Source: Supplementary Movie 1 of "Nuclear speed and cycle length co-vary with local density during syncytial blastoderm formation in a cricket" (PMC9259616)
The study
The authors use live imaging, nuclear tracking, computer models and physical constriction to study how nuclei become positioned in embryos of the cricket Gryllus bimaculatus before the blastoderm forms. At this stage the embryo is a syncytium: nuclei share one cytoplasm, with no cell membranes between them.

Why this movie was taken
To view nuclei and their surroundings together in a live, otherwise unmanipulated transgenic embryo. White: nuclei, labelled with Histone2B-EGFP. Magenta: myristoylated and palmitoylated tdTomato (mtdT), found mainly in the cytoplasm immediately around each nucleus (the 'energid') and excluded from putative yolk granules, so granules appear as dark shapes with magenta outlines. Single panel, centred about 20% of the embryo's length from the anterior pole. Methods indicate confocal imaging at 28.5 °C, shown as maximum projections. The printed clock runs from 0 to 264 min over 133 frames (about 2 min per frame if evenly spaced). Scale bar 20 µm.

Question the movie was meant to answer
How do the nuclei, the cytoplasm around them and the putative yolk granules behave over time, and how do their movements relate to one another?

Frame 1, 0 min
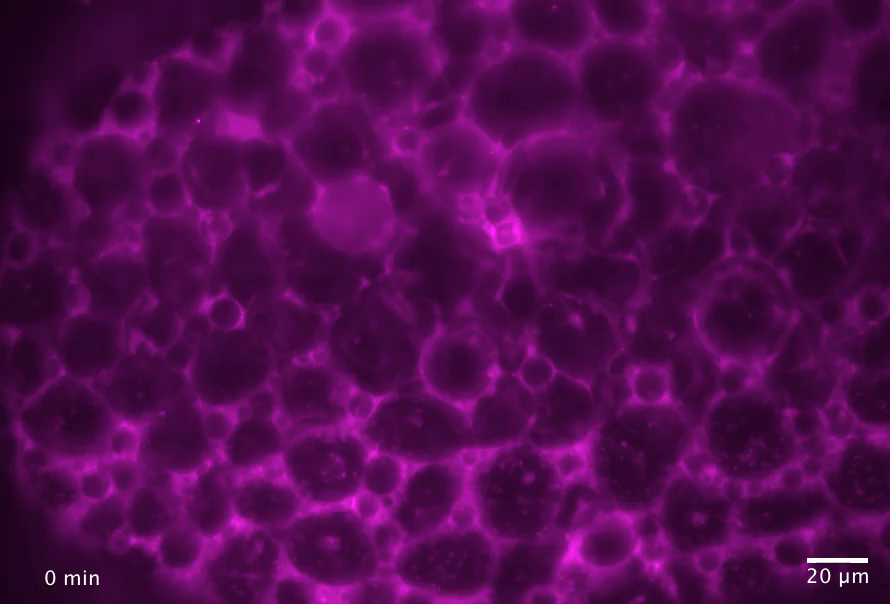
This cricket embryo is a syncytium, one shared cytoplasm packed with putative yolk granules. Its nuclei divide without cell membranes forming between them, and each carries a coat of cytoplasm, together called an energid. In insects of this kind, energids spread through the yolk and reach the periphery before cellularisation. In *Drosophila*, cytoplasmic flows driven by cortical contraction help spread the early nuclei; energids could instead be moved by forces generated around each nucleus, probably by microtubule asters. The two labels let us ask whether nuclei, their cytoplasm and the surrounding granules drift together, or whether energids push through a yolk that moves differently.

At the start, this anterior region appears to be still unoccupied: no Histone2B-EGFP nucleus is visible, and mtdT forms no obvious energid islands. The granules, from a few micrometres to roughly 30 µm across, crowd together and exclude mtdT, so cytoplasm is confined to thin seams and small junctional pockets. The brighter pockets contain no visible nucleus, so they are probably just wider cytoplasmic gaps. One round body is filled with mtdT rather than outlined by it; its identity is unclear. Nuclei are presumably still deeper or farther posterior, and a single frame cannot show whether the yolk is moving.

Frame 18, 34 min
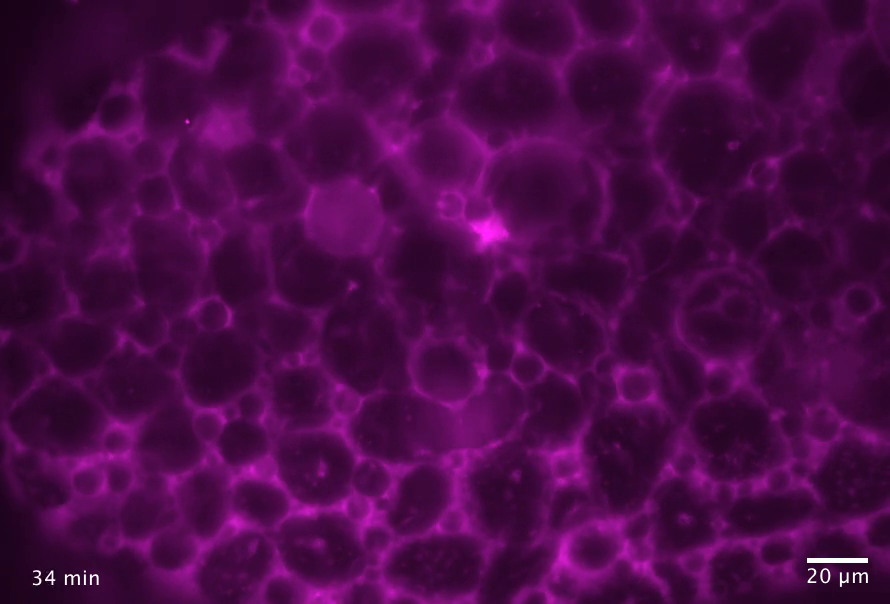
The yolk behaves as a slowly creeping, packed mass: granules keep their neighbours and shift together by about 4 µm toward the nearby curved end of the embryo, presumably anterior, over 34 min. That is roughly 0.12 µm/min, too slow and uniform to suggest strong cytoplasmic streaming here; slight drift of the whole embryo could look the same.

Against this calm background, diffuse mtdT patches come and go. One appears between large granules by 6 min, has shifted by 12 min and is gone by 16 min, while the granules around it barely move. Another builds from about 22 min and overlies granules near the middle of the field, and a third is faint on the side away from the embryo end at 34 min. These are probably energids below the focal plane, but no Histone2B-EGFP nucleus confirms it, and deep cytoplasm alone could explain them.

One junctional pocket that held a small granule becomes a compact, mtdT-filled star between 12 and 16 min, then stays put: probably the granule left or collapsed and cytoplasm filled its space.

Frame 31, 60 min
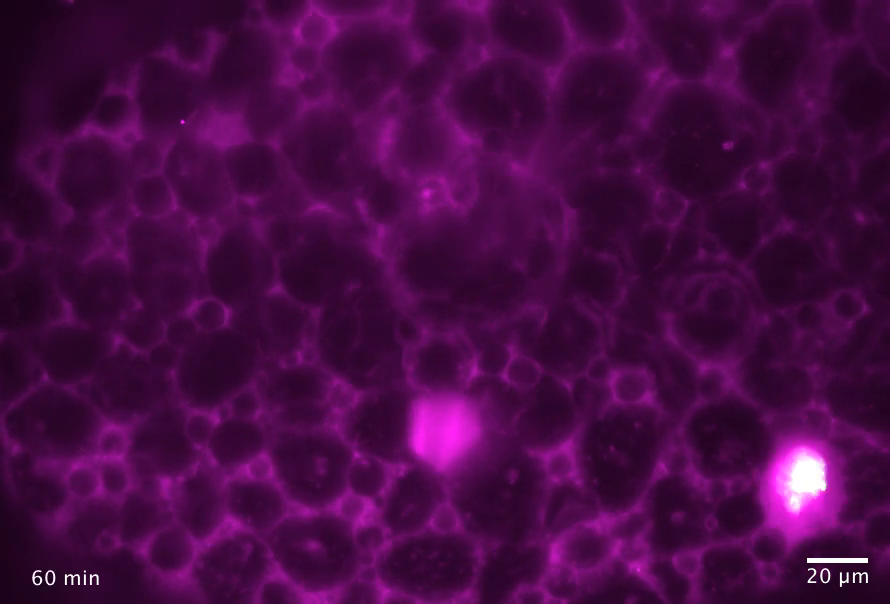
Energids are now arriving: the two mtdT patches suspected of being deep energids brighten and sharpen from 42 min, as expected if they rise through the yolk into focus. In the posterior-side one, Histone2B-EGFP appears at 46 min and is large, bright and irregular by 60 min, confirming a nucleus inside its cytoplasm; its uneven edge may mean chromosomes are starting to condense. The middle energid shows its nucleus only briefly. A rounded nucleus is visible at 52-54 min, has dimmed to a pale body with a small bright spot at 56, and is gone by 58 while the cytoplasm stays, so the nucleus probably dropped below the imaged depth or its chromosomes gathered there for mitosis.

From 42 to 60 min the posterior-side energid also travels about 20 µm sideways, roughly 1 µm/min, while surrounding granules shift only 1-2 µm. Bulk flow should have carried those granules along, so this favours local force, probably asters, although deeper flow is invisible here. The middle energid rises almost in place.

The yolk also remodels locally: the mtdT-filled body disappears by 42 min, and between 56 and 60 min the star disperses as an outline roughly 55 µm wide replaces neighbouring granules, probably by fusion.

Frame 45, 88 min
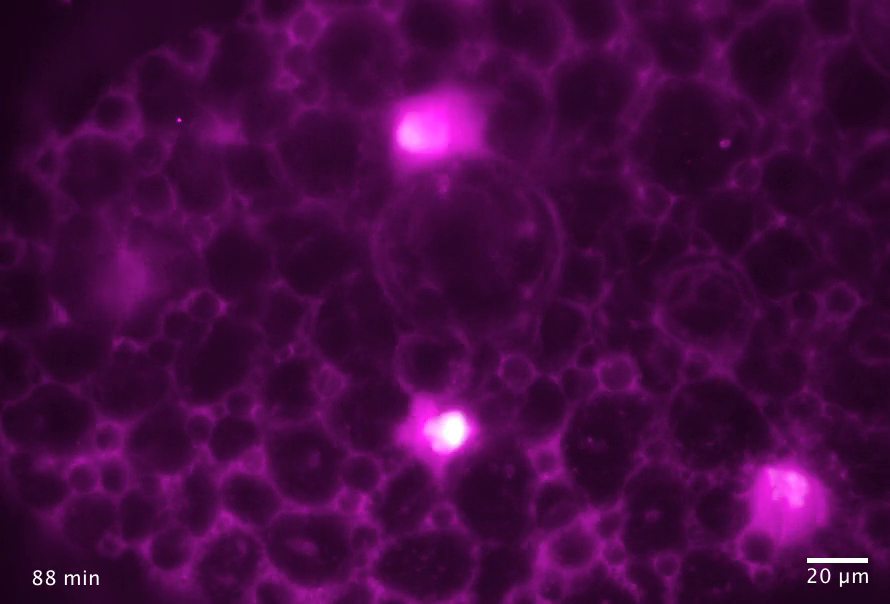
The posterior-side nucleus goes through mitosis while its energid pauses. Histone2B-EGFP resolves into threads at 62 min and gathers into a ragged mass by 66-74. At 76 it becomes a bright body with trailing arms beside a fainter, blurred mass, and at 78 a single compact body about 6 µm across remains. That fits anaphase along a tilted axis, with one chromatid set moving below the imaged depth. The remaining set is larger, dimmer and lobed by 84-88 min, suggesting decondensation; the lobes may be karyomeres, separate chromosome vesicles before they merge. The energid shifts only about 5 µm, much like its neighbours.

The middle energid, with no nucleus visible from 58 to 74 min, regains a small compact one at 76 that swells steadily to 88. A deep division at nearly the same time, with one daughter set rising into view, would explain both the absence and the growth, but a change of depth alone is possible.

A third energid surfaces beside the large granule: a diffuse mtdT patch at 68-70 min gains a faint nucleus by 78 and a broad, rounded one by 88, while travelling about 13 µm in those last ten minutes, again faster than the granules. Another deep energid is probably approaching nearer the anterior end.

The large outline persists and rounds up, supporting fusion.

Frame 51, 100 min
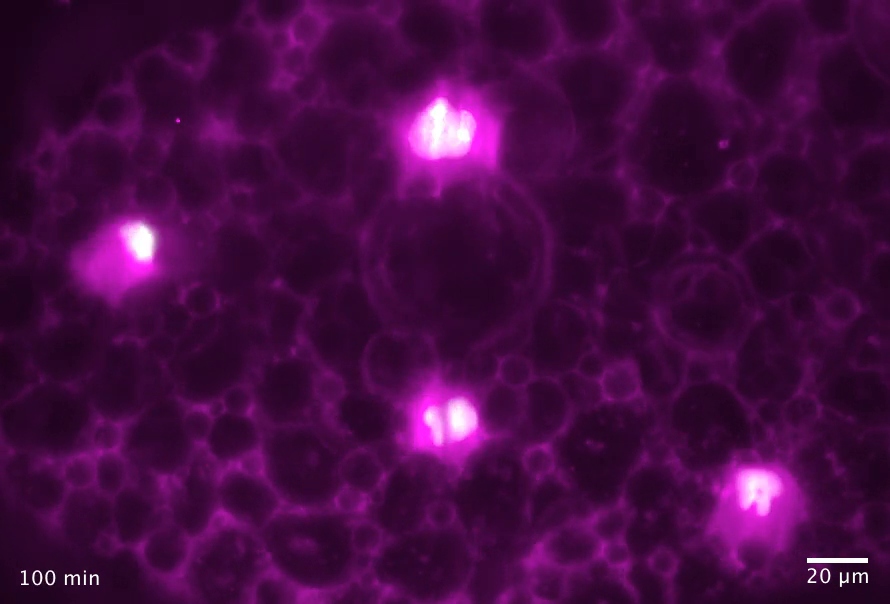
Four energids now occupy this region, and each moves independently of the yolk. The suspected anterior one stays diffuse until 94 min; Histone2B-EGFP then appears at 96 and is intense by 98, confirming a nucleus rising into view. It sits at one edge of its cytoplasm and moves about 9 µm in four minutes while an adjacent small granule hardly moves. That off-centre position would fit a nucleus pulled at the energid's leading edge, though oblique ascent could contribute.

The middle nucleus, compact until 92 min, shows two unequal lobes from 94. Their spacing then stays near 8 µm within one energid, so this could be stalled daughters or a lobed nucleus re-forming; separation is not established. The nucleus beside the large granule enlarges and goes from smooth to coarsely lobed by 100 min, which could be a nucleus still re-forming or the first condensation. It shifts about 8 µm opposite to that granule, arguing against shared flow.

The posterior-side energid resumes travel, its nucleus going about 10 µm anteriorly, mostly after 92 min, as it brightens but remains lobed.

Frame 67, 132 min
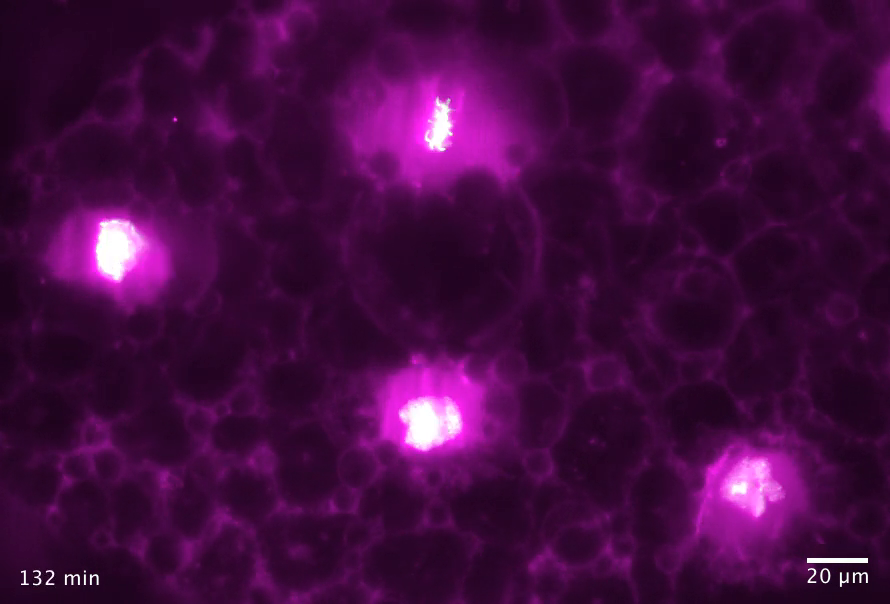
Travel largely stops as the energids enter mitosis one after another. Beside the large granule, the lobed nucleus becomes round and speckled by 116 min, gathers at 128, and is a narrow plate about 17 µm long at 132: chromosomes aligned at metaphase, seen edge-on.

Its mtdT coat widens from about 40 to 60 µm across the plate, along the expected spindle axis, probably as spindle and asters enlarge and gather cytoplasm. The anterior nucleus also becomes speckled, narrowing by 132. The middle one's lobes join after 116 and coarsen, favouring one re-formed nucleus over stalled daughters. The posterior-side nucleus is still only lobed and coarse, so any shared cell-cycle signal acts with a stagger.

The nucleus beside the granule and the posterior-side one shift only 1-3 µm, no more than the yolk. The middle one creeps about 5 µm and the anterior one about 8 µm over the whole half hour, and the anterior one's cytoplasm comes to surround it. mtdT at the posterior edge probably marks another energid, though no nucleus is visible.

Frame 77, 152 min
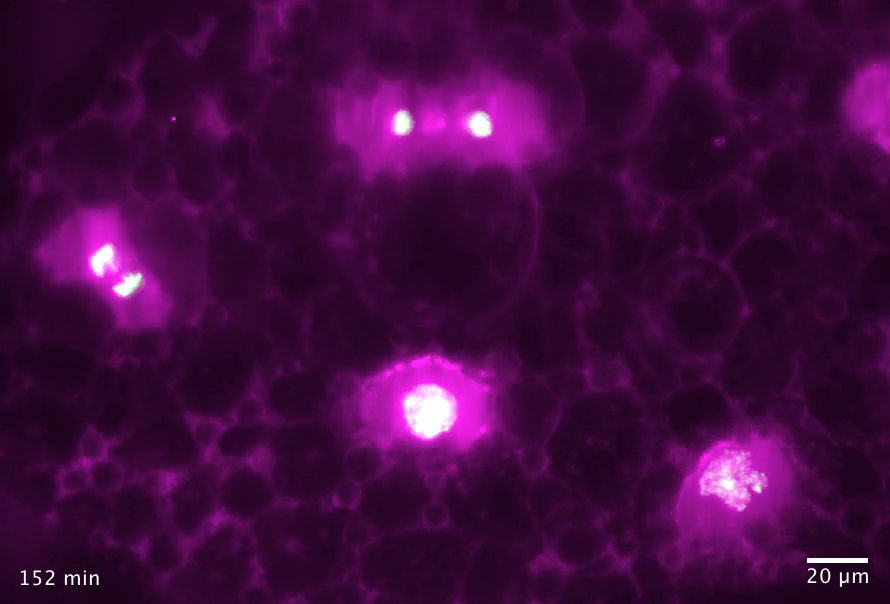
Two energids now separate their chromosomes. Beside the large granule, the metaphase plate lasts until 144 min, then splits by 146; sister masses move from about 9 to 25 µm apart by 152, shortening into compact bodies. Separation this wide probably combines kinetochore pulling with spindle elongation. The energid stretches along the same axis to about 75 µm while the large granule stays put, so cytoplasm follows the spindle rather than a yolk flow. mtdT lingering between the sisters probably marks midzone membranes.

The anterior plate turns by roughly 35° between 134 and 146 min, before its sisters part at 150-152, and its cytoplasm already forms two lobes along the new axis, perhaps around the asters.

The other two nuclei lag, so synchrony is loose: the middle one becomes round and speckled, and the posterior-side one resolves into finer clumps, probably condensing. The latter still moves about 6 µm anteriorly near its energid's forward edge, past nearly still granules. The energid at the posterior edge enters further, its nucleus still unseen.

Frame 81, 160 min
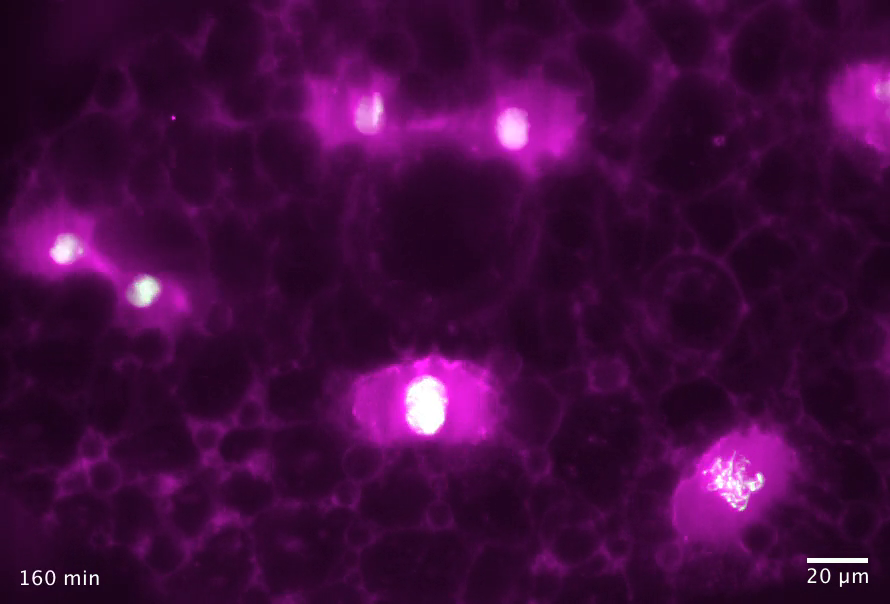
The two dividing energids now push their sister nuclei apart and divide their cytoplasm without visible daughter-cell boundaries. Beside the large granule, sister separation grows from about 25 to 47 µm, accelerating from roughly 2 to 3.5 µm/min; the anterior pair goes from about 11 to 29 µm as its axis turns another 15° or so. Histone2B-EGFP broadens and dims in the sisters beside the granule, suggesting decondensation, so movement continues beyond early anaphase.

Each sister takes an mtdT lobe, joined by a thinning strand, probably midzone remnants. Beside the nearly stationary granule, most cytoplasm lies ahead of the outward-moving nuclei. Probably asters pull outward while midzone elongation pushes; the leading-edge position suggested at 100 min is therefore not general.

The middle chromosomes narrow toward a metaphase plate, while their energid lengthens across it. The posterior-side nucleus resolves into threads, consistent with prophase, and almost stops travelling. Histone2B-EGFP appears in the posterior-edge energid from 156 min, confirming its nucleus.

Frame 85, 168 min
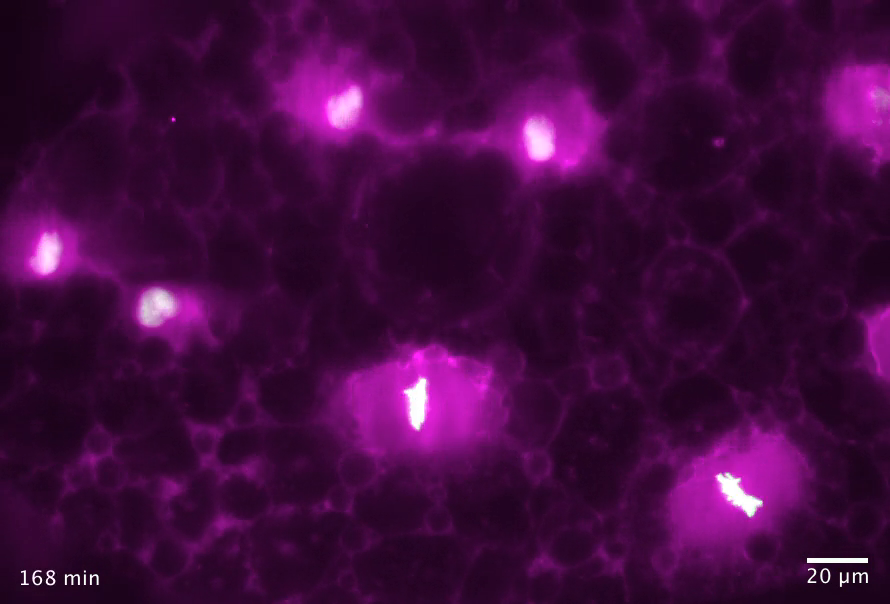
The sister nuclei keep moving apart while the strand between them thins, breaks up and bows, so pulling by asters, probably on the surrounding cytoplasm, now looks more likely than midzone pushing alone. Beside the stationary large granule, separation grows from about 47 to 64 µm, slowing from roughly 3 µm/min to 1.5 after 164 min. The mtdT strand still spans most of the gap at 168 min but is uneven and sags against the granule, unlike a taut, straight pushing rod; microtubules are unlabelled, so some midzone force could remain. Each sister still trails most of its cytoplasm. The anterior pair reaches about 40 µm more slowly, its axis now steady; the inner sister's lobed chromatin suggests karyomeres.

The posterior-side nucleus catches up with the middle one. Its threads gather by 162 min, loose arms draw in, and both nuclei hold narrow metaphase plates by 168; such rapid gathering suggests prometaphase was already near at 160. Both plates lie across their energid's long axis, and the middle energid lengthens by a few more micrometres, again ahead of anaphase. Another energid probably enters at the posterior edge, nucleus unseen.

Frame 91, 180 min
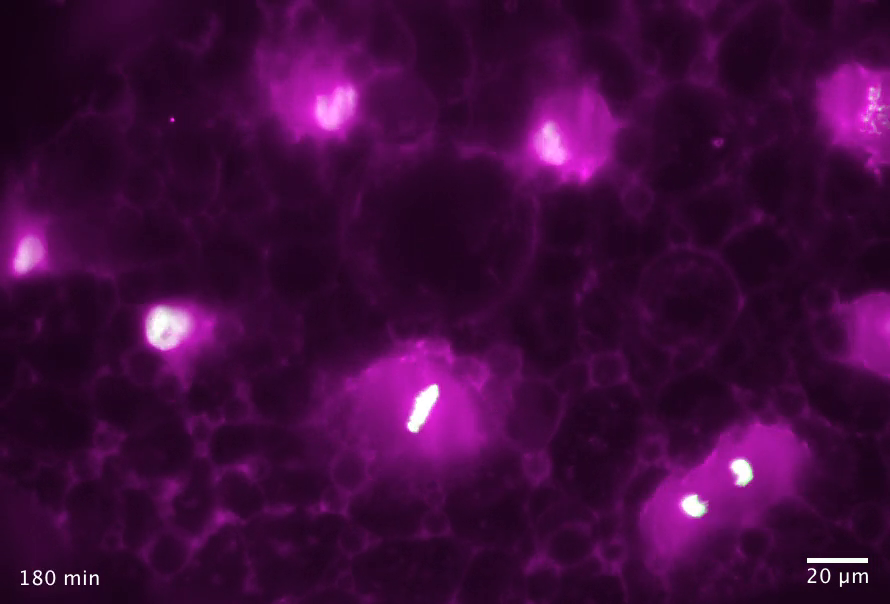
The posterior-side energid now overtakes the middle one into anaphase, so each spindle keeps some timing of its own despite the shared cytoplasm. Its metaphase plate holds until 174 min. By 176, about 100 min after its chromatin appeared to split at 76, its chromatids form two bars still joined at their ends, probably trailing arms, and by 180 they are compact masses about 20 µm apart, separating at roughly 3 µm/min. The energid stretches along that axis by 10-14 µm. The middle plate stays in metaphase and turns by about 24°, without clear further lengthening of its energid, so the earlier lengthening did not signal imminent anaphase.

Older sisters slow as they exit mitosis: the pair beside the large granule gains about 8 µm, to 72, as its mtdT strand breaks, while the anterior pair reaches about 51. The inner anterior sister enlarges and its lobes become less distinct, consistent with karyomeres merging; the outer one dims, probably moving out of focus. Granules barely shift.

At the posterior edge, one nucleus becomes speckled, probably condensing, while the other energid advances about 10 µm, its nucleus still unseen.

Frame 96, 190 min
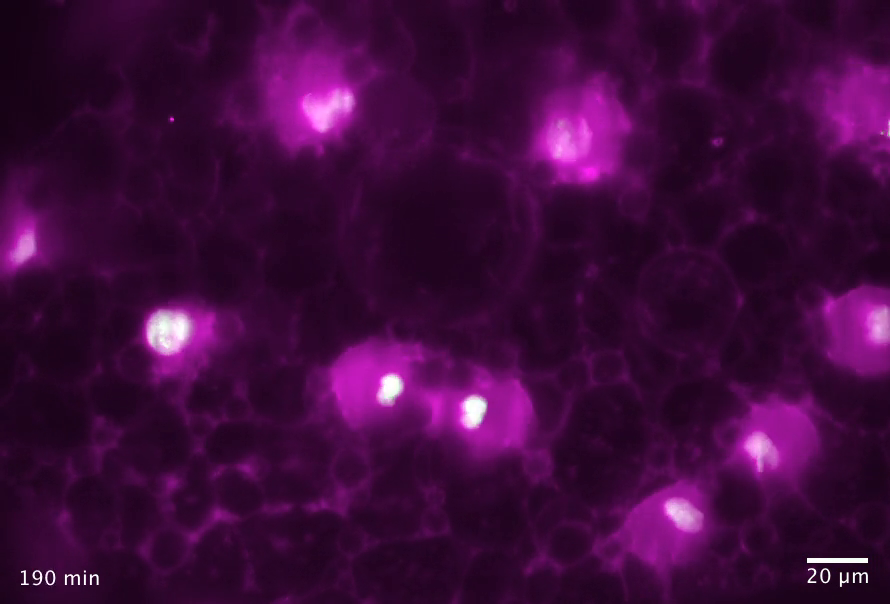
The middle energid now divides its chromosomes, while its posterior-side neighbour finishes dividing its cytoplasm. The middle plate splits by 182 min, its chromatid sets briefly joined at one end, probably by trailing arms. The sisters move from about 8 to 28 µm apart by 190, slowing from about 4 to under 2 µm/min. Their axis swings back by about 10°, partly undoing the turn made at metaphase, and small granules sit in the indentation between the two cytoplasmic lobes.

The posterior-side pair separates from about 20 to 33 µm. It slows from nearly 2 to just over 1 µm/min but does not stall as its mtdT bridge thins and disappears by about 188 min and chromatin decondenses. This pair therefore also fits aster pulling that continues after the midzone link is lost, although both forces may contribute early.

Beside the large granule, the posterior sister broadens and moves about 5 µm, but it stays about 5 µm behind the centre of its cytoplasm: nucleus and coat travel together and recentring has not clearly begun.

At the posterior edge, one energid advances with its nucleus now visible, while the other's clumped nucleus moves out of view. Their opposite movements through nearly still granules again argue against shared flow.

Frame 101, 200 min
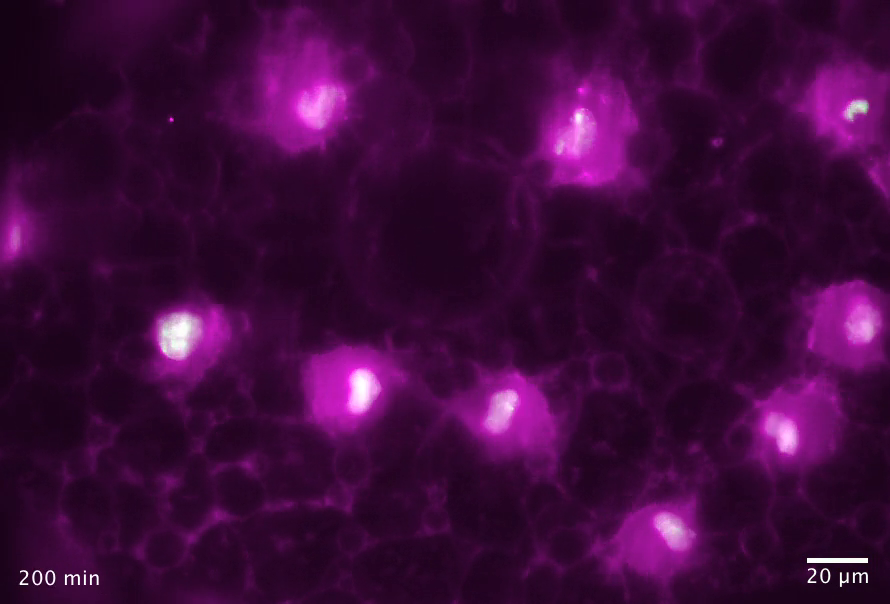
The middle and posterior-side pairs keep spreading as they leave mitosis, so separation outlasts the visible link between sisters. The middle pair moves from about 28 to 46 µm apart, still nearly 2 µm/min, while its mtdT bridge thins to a faint strand and its Histone2B-EGFP masses enlarge, probably decondensing. The posterior-side pair, bridge already gone, widens from about 33 to 48 µm at a steady 1.5 µm/min, which strengthens the case for aster pulling without midzone pushing. In both, cytoplasm still leads and nuclei trail, and neighbouring granules barely move.

The inner anterior nucleus moves about 4 µm toward its cytoplasm, but most of this is shared with the coat, so any recentring is slight; its sister approaches the edge of view.

At the posterior edge, the energid whose chromatin had left view moves inward by 194 min carrying a small, intense crescent. That is condensed chromatin, perhaps one anaphase sister of a division outside the field, though a tilted metaphase plate is possible. The energid below it also advances, its nucleus now closer to the centre of its cytoplasm.

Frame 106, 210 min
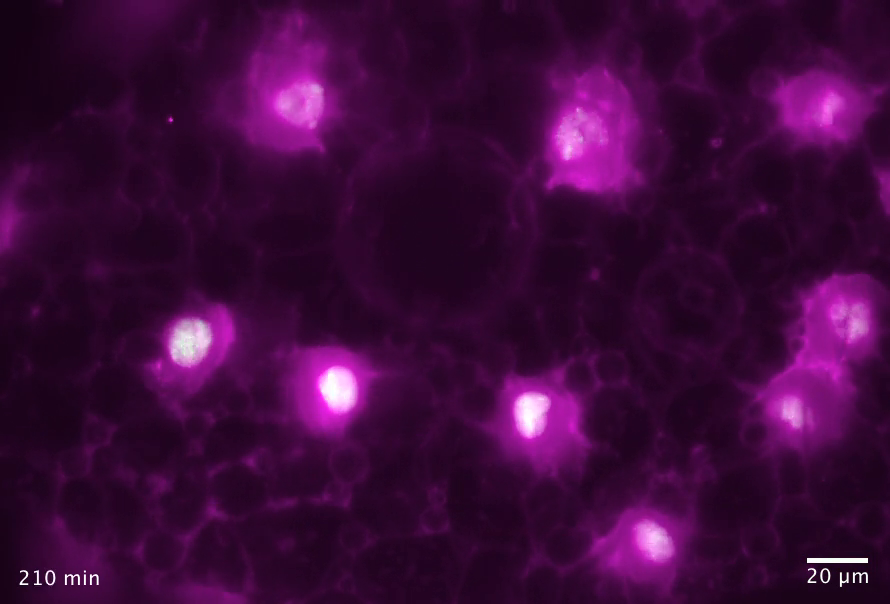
The newly separated energids keep migrating through the yolk while their nuclei rebuild after mitosis. The middle sisters spread from about 46 to 63 µm and still gain ground after their faint mtdT strand fades around 206 min; the posterior-side pair goes from about 48 to 62 µm. The large granule stays put, so asters pulling on nearby cytoplasm remain the best explanation. The middle nuclei broaden, one still notched, consistent with karyomeres merging.

Some older nuclei begin to recentre. The anterior sister beside the granule rounds up and moves about 6 µm while its cytoplasm moves less, cutting its offset from the coat's centre from about 7 to 5 µm, and the inner anterior nucleus gains 1-2 µm on its coat. The posterior sister beside the granule stays about 5 µm off centre, so recentring is not simultaneous even between sisters.

At the posterior edge, the crescent broadens and dims from about 206 min as its energid advances 9 µm. That favours a decondensing anaphase sister over a tilted metaphase plate, though focus could contribute. Below it, another energid's cytoplasm meets that of a posterior-side daughter, but their nuclei remain about 35 µm apart. Whether such contact stops or repels them is the next test.

